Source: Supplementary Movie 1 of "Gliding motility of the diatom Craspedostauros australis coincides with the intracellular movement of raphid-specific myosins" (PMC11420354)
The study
The authors examine how the raphid diatom Craspedostauros australis, a single-celled alga with a rigid silica wall, glides on surfaces. They tag actin and selected myosins with GFP and film them in living cells to test whether either could supply the force for gliding.

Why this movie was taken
It is part of the test of actin dynamics. A gliding cell expressing N-terminally GFP-tagged actin was filmed by dual-colour TIRF microscopy, which excites only fluorescence close to the coverslip. The bundles follow the curved cell wall, so their whole length is hard to image at once. Upper panel: composite of GFP-actin (green, raphe-associated actin bundles) and chloroplast autofluorescence (magenta, two chloroplasts, tracked as a proxy for cell movement). Lower panel: GFP channel only (greyscale), registered using the chloroplast tracking so that cell displacement and rotation are subtracted. One frame every 100 ms; printed clock 0.0 to 25.0 s. Scale bar 5 µm.

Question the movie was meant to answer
How does the GFP-actin signal behave over time relative to the cell body while the cell glides?

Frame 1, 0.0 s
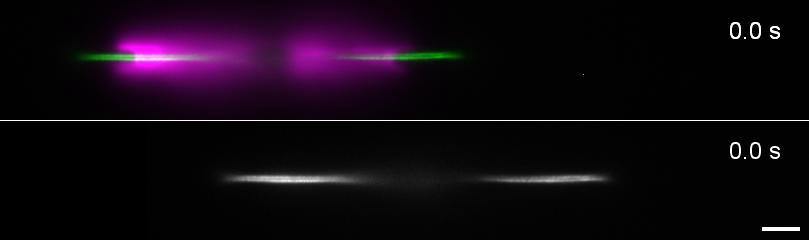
Craspedostauros australis is a pennate diatom enclosed in a rigid silica wall, so it cannot crawl by changing shape. It glides along the raphe, a slit through the wall, and secretes adhesive mucilage strands through it. Actin bundles lie just inside the plasma membrane beneath the raphe. In the long-standing model, myosins walk along these bundles and pull on transmembrane links to the mucilage. Because the strands are stuck to the substrate, the cell moves the opposite way. An alternative is that the actin itself moves or turns over directionally and supplies the force. GFP-actin viewed in the cell's own frame of reference tests this: fixed tracks should stay still relative to the cell body, whereas actin-driven propulsion should show flow, growth or shrinkage.

Here the raphe side faces the coverslip, and GFP-actin forms two straight, narrow stretches along the long axis, together spanning roughly 50 µm and reaching past the two chloroplasts toward the poles. Within one stretch the signal hints at two parallel strands, probably paired bundles flanking the slit. Actin fades at mid-cell, near where the raphe is normally interrupted by the central nodule, but wall curvature lifting the bundles out of the TIRF field could also explain this. One frame cannot yet show whether the cell is gliding.

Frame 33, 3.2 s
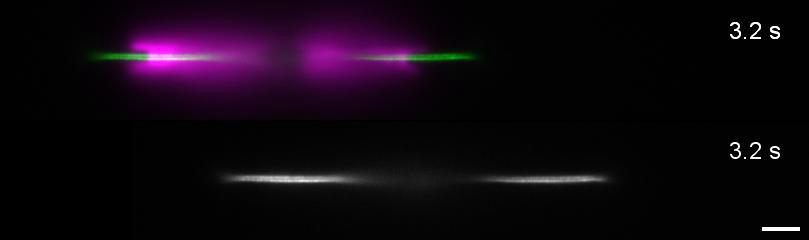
The diatom is gliding: both chloroplasts and the actin bundles move together along the long axis, toward the pole beyond the dimmer chloroplast. It covers about 1.8 µm in 3.2 s, most of it in the first 2 s (roughly 0.7-0.8 µm/s), then creeps. That is slow for this species, whose cells most often glide near 2 µm/s and can reach 8 µm/s (PMC13056149). The slowdown may reflect fewer engaged motors or a tug-of-war between adhesions, but neither is visible here.

In the cell's own frame of reference, the GFP-actin hardly changes: both stretches keep their ends, length and mid-cell gap. If the bundles were held by the substrate while the cell advanced, they should have slid back by about 1.8 µm, which would be obvious. So the actin travels with the cell, as expected for anchored tracks on which motors could pull. Subunit turnover within an evenly labelled bundle could still escape notice, and this interval is short.

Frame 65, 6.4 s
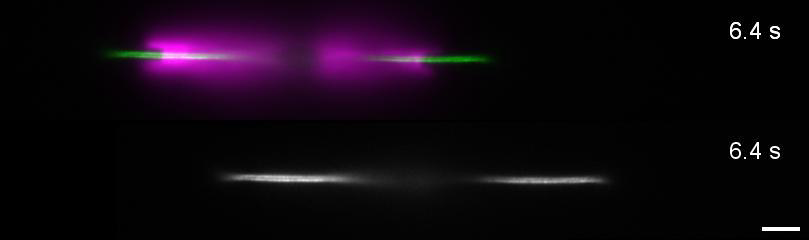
The diatom creeps, then speeds up again in the same direction: it advances only a few tenths of a micrometre until about 4.8 s, then accelerates to roughly 1 µm/s, for a total of nearly 2 µm. It also swings slightly as it accelerates, the trailing half of the raphe bundles shifting to one side and the leading half to the other. A rigid cell would do this if it pivoted around a limited patch of adhesion. Such jerky gliding is common in raphid diatoms and probably reflects mucilage strands holding and then releasing, or more motors engaging, though neither is labelled here.

The actin bundles do not slide in response to this change of pace. In the cell's frame of reference, the mid-cell gap and the unevenness along each stretch stay in place through creep and acceleration, apart from a trace of tilt, probably rotation the registration missed. The tip of the leading stretch dims by roughly a seventh as the cell accelerates, while the trailing stretch holds its brightness, so the leading pole may be lifting slightly off the coverslip. Visible sliding or growth of actin therefore does not accompany the burst, so the speed is more likely set by motors or adhesions.

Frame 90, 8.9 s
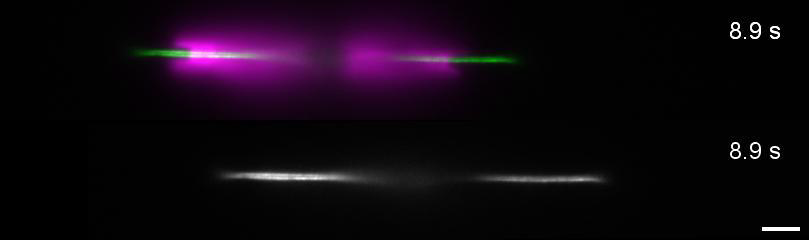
The diatom keeps accelerating along the same path. It advances at about 1 µm/s until roughly 7.3 s, then reaches about 2 µm/s by 8.5-8.9 s, covering about 3.6 µm in total. It swings a little further the same way, so its long axis is still turning slightly as it gains speed. The sustained rise suggests more motors pulling in the same direction or fewer adhesions resisting, but neither is labelled.

As it speeds up, the leading actin stretch dims by about a fifth along most of its length while the trailing stretch brightens slightly. Opposite changes in the two halves of a rigid cell suggest rocking: the leading half probably lifts out of the TIRF field as the trailing half presses closer. In other C. australis cells, one raphe branch can lift and detach during gliding (PMC13056149), but this cell's contacts are not imaged.

The bundles do not slide. In the cell's own frame of reference, both stretches keep their internal pattern and mid-cell gap, so a doubling of speed brings no visible flow. Balanced turnover in an evenly labelled bundle could still be hidden, but to drive this speed filaments would have to flow at about 2 µm/s. In other cells actin usually elongates well below that, whereas fast myosins can match it.

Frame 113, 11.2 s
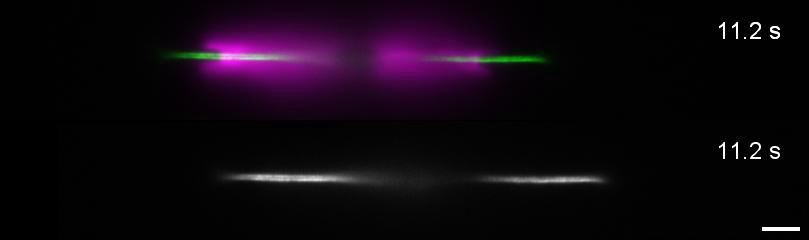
The diatom stops gaining speed for a while, then pushes on: it covers about 4 µm in 2.3 s in the same direction, fluctuating between about 1.5 and 1.9 µm/s until 10.5 s and climbing past 2 µm/s by 11.2 s. The creeping pauses seen earlier are absent, suggesting that force stays ahead of adhesive drag.

The cell also rocks back. The leading actin stretch regains most of its lost brightness after 10 s while the outer tip of the trailing stretch begins to fade, as if the leading half settles onto the coverslip and the trailing pole starts to lift. At the same time the trailing half shifts sideways by about 0.3 µm while the leading half barely does, undoing about half of the earlier swing. Together these suggest that the main grip is passing toward the leading half, though adhesion itself is unlabelled.

The cell has now travelled about 11 µm in total, over half the length of one actin stretch. Yet in its own frame of reference the bundles keep their place and mid-cell gap, and the paired trailing strands persist. This strengthens the case for anchored tracks and against bulk sliding or net growth, although balanced subunit turnover remains untested.

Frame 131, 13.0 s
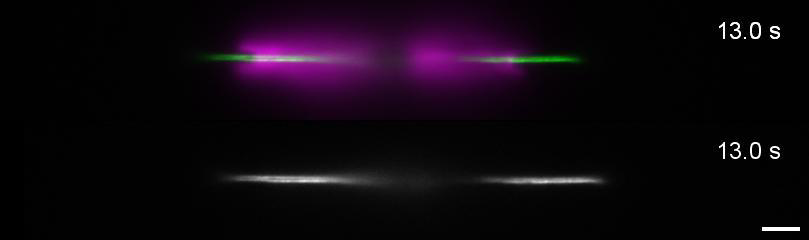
The diatom now makes its fastest run, covering about 4.5 µm in 1.8 s in the same direction. It averages about 2.5 µm/s, varying only between roughly 2.3 and 2.8 µm/s, so propulsion stays well ahead of drag. Probably many motors share the load, or mucilage strands detach smoothly as they are passed along the raphe; neither is labelled. The trailing half swings slightly further until about 12 s, undoing most of the earlier turn, and the cell then holds that heading.

The leading actin stretch is back at about its starting brightness by 12 s, so its earlier dimming was a passing change of height rather than lost actin. The outer trailing tip loses about another quarter of its signal, more likely because that pole tilts away from the coverslip.

Relative to the cell, the stretches keep their internal pattern and mid-cell gap, and the paired trailing strands persist. Bulk filament flow matching this speed would have carried that pattern more than 4 µm along the bundle. A faint band does sweep back through the leading stretch at about the cell's speed, but it stays near one place on the coverslip and the bundle's own pattern does not move with it, so uneven illumination is more likely than actin flow.

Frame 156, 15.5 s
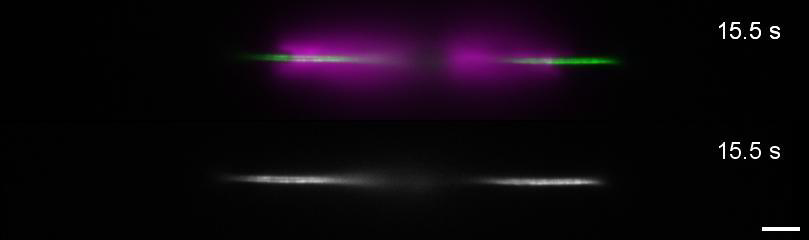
The diatom keeps gliding in the same direction but falters once, covering about 5 µm in 2.5 s. It slows from about 2.4 µm/s to roughly 1.5 µm/s near 14.3 s, then recovers to about 2 µm/s without stopping. A brief extra drag, or a dip in pulling motors, therefore only dents the speed. The leading half drifts sideways by about 0.2 µm while the trailing half holds its line, so the long axis tilts slightly again, but so small a shift says little about where the grip lies.

The cell has travelled about 21 µm in total, roughly the full length of one actin stretch, yet GFP-actin keeps its place relative to the chloroplasts. The mid-cell gap persists and the paired trailing strands remain traceable. The outer trailing tip loses more than another quarter of its signal, so the bright part of that stretch shortens by about 1 µm while the leading mid-stretch holds steady. A faint, blurred tail still reaches the original end, so this fits that pole lifting better than filaments retracting. The slight shift of the leading stretch in the cell's frame is mainly sideways, probably uncorrected rotation, rather than flow along the raphe.

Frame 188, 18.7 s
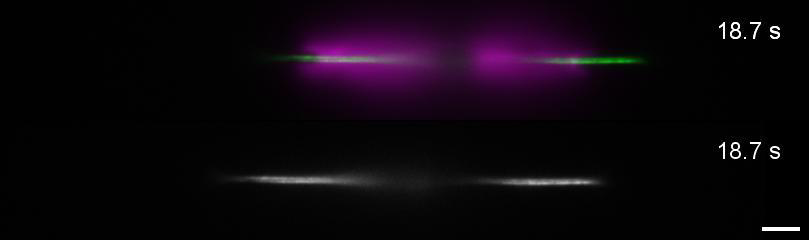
The diatom brakes, idles and then starts to speed up again, still gliding in the same direction, and covers about 3.3 µm in 3.2 s. It leaves about 2 µm/s soon after 15.6 s, drops to about 0.6 µm/s near 16.6 s, holds roughly 0.8-1.1 µm/s from 17 to 18.3 s, then accelerates past 1.5 µm/s as the interval ends. It neither stops nor reverses. Extra drag from mucilage strands slow to detach, fewer pulling motors, or motors briefly opposing one another could each explain the dip. The long axis barely turns, so there is little sign of a pivot around one off-centre adhesion.

GFP-actin does not move to match. In the cell's frame of reference, both stretches keep their place and mid-cell gap through braking as well as acceleration, and the paired trailing strands are still partly resolved, so visible flow or growth does not set the speed. The outer trailing tip loses roughly another quarter of its signal and the bright part draws in by nearly 1 µm more, still with a faint tail reaching the original end. Bleaching is unlikely to explain most of this: a stationary GFP-actin cell from the same study loses only about a tenth of its actin signal in 30 s, so the pole has more likely lifted further.

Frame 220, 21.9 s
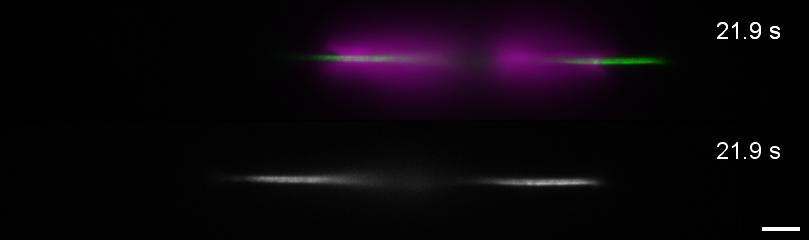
The diatom surges, slows to a creep and begins to surge again, always in the same direction, covering nearly 3 µm. It peaks at about 1.8 µm/s near 18.9 s, decays steadily to about 0.4 µm/s by 21.2 s, and is back above 1 µm/s by 21.9 s. Propulsion therefore comes in pulses a few seconds apart, as if sets of mucilage strands load, hold and release, or motors engage in waves; neither is labelled. Net force still favours the same pole, and the long axis barely turns, so the slowdown shows no obvious off-centre pivot.

In the cell's frame of reference, GFP-actin ignores these pulses: both stretches keep their place and mid-cell gap, as expected of anchored tracks, and the paired trailing strands are only just resolved. The trailing stretch dims by roughly another seventh and its outer tip is now very faint, while the middle of the leading stretch stays bright. Uniform bleaching would not explain this, so the trailing half probably sits farther from the coverslip; a small local loss of actin cannot be excluded, but no retraction matches the cell's travel.

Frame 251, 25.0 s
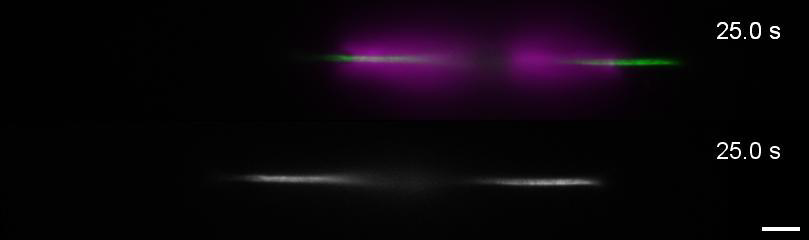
The diatom winds down without stopping or reversing: it advances about 2 µm in the same direction, peaking near 1.3 µm/s around 22.1 s, holding about 1 µm/s until 22.9 s, and creeping at 0.2-0.4 µm/s from about 23.4 s. Fewer pulling motors or more drag from mucilage strands could explain this; neither is labelled. The long axis barely turns.

In the cell's frame of reference, GFP-actin keeps its place and mid-cell gap. The paired trailing strands blur together from about 22.9 s, but that stretch does not shift or shorten, so lost resolution from slight lifting or weaker signal is more likely than the strands merging.

Over 25 s the cell has travelled about 29 µm, more than one actin stretch, through creep, acceleration and braking. The pattern within the bundles has moved less than about 1 µm relative to the chloroplasts, a few per cent of that distance. This argues against bulk actin movement as the propulsive force and fits fixed tracks for motors, though it does not show myosin pulling. Balanced subunit turnover remains possible; photobleaching a segment would test it.

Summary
Craspedostauros australis has a rigid wall, so it must convert force inside the cell into movement along its raphe. In the prevailing model, myosins on raphe-associated actin bundles pull mucilage strands stuck to the substrate; neither motors nor mucilage are labelled here. The cell glides toward one pole throughout, covering about 29 µm in 25 s. It starts at about 0.7-0.8 µm/s, creeps from roughly 2 to 4.8 s, then accelerates to about 2 µm/s by 8.5 s. It runs fastest, about 2.5 µm/s, between 11.2 and 13.0 s, drops to about 0.6 µm/s near 16.6 s, surges again to about 1.8 µm/s at 18.9 s and 1.3 µm/s at 22.1 s with a creep between, and creeps after 23.4 s. Its axis swings by about a degree up to 9 s, then mostly back by 12 s. The actin bundles travel with the cell as two stretches separated by a mid-cell gap, whatever its speed. Their brightness is less constant: the leading stretch dims by about a fifth around 9 s and recovers by 12 s, and the trailing stretch then fades from its outer tip. The bright part of the trailing stretch draws in by about 3 µm, mostly between 11 and 19 s, and the leading end by 1-2 µm over the movie.

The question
Relative to the cell body, GFP-actin stays essentially in place. The pattern within the bundles moves less than about 1 µm relative to the chloroplasts while the cell moves about 29 µm, farther than the length of either stretch. The fading at the ends is far too small and too local to account for propulsion. A faint tail still marks the original trailing end, so that pole has probably lifted in the TIRF field; small local shortening, especially at the leading end, cannot be excluded. The movie therefore answers clearly for visible bulk flow or growth, but only partly for actin dynamics: subunit turnover in an evenly labelled bundle would be hidden. It fits stable tracks for motors without showing that myosin pulls.

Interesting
1. Speed varies more than tenfold, in pulses a few seconds apart, without reversal or visible actin flow. Motor engagement or mucilage adhesion may set the pace. The variation is clear; its cause is unknown. Imaging tagged myosin and labelled mucilage together, with traction measurements, would separate pulling from drag.

2. The cell seems to rock as it turns. While its axis swings at 5-9 s, the leading actin dims as the trailing actin holds or brightens; as the axis swings back at 10-12 s, the leading actin recovers and the trailing tip starts to fade. Grip may pass from one raphe branch to the other, as seen by interference reflection in other cells of this species, which switch between one- and two-branch contact (PMC13056149). I am confident of the rotation and brightness changes, moderately so of the rocking, and unsure that adhesion causes it. Interference reflection during GFP-actin imaging would test this.

3. By the end, the trailing mid-stretch has lost about half its GFP signal and its tip nearly three-quarters, but the leading mid-stretch only about a sixth. Bleaching alone is unlikely: a stationary GFP-actin cell from the same study loses only about a tenth in 30 s. The chloroplasts are weaker evidence, because both dim here by 30% or more, as they do in the stationary cell, although the outer trailing chloroplast loses most. Tilt of the trailing half is the likeliest reading, with moderate confidence; local actin loss remains possible. Varying the TIRF penetration depth would distinguish these.

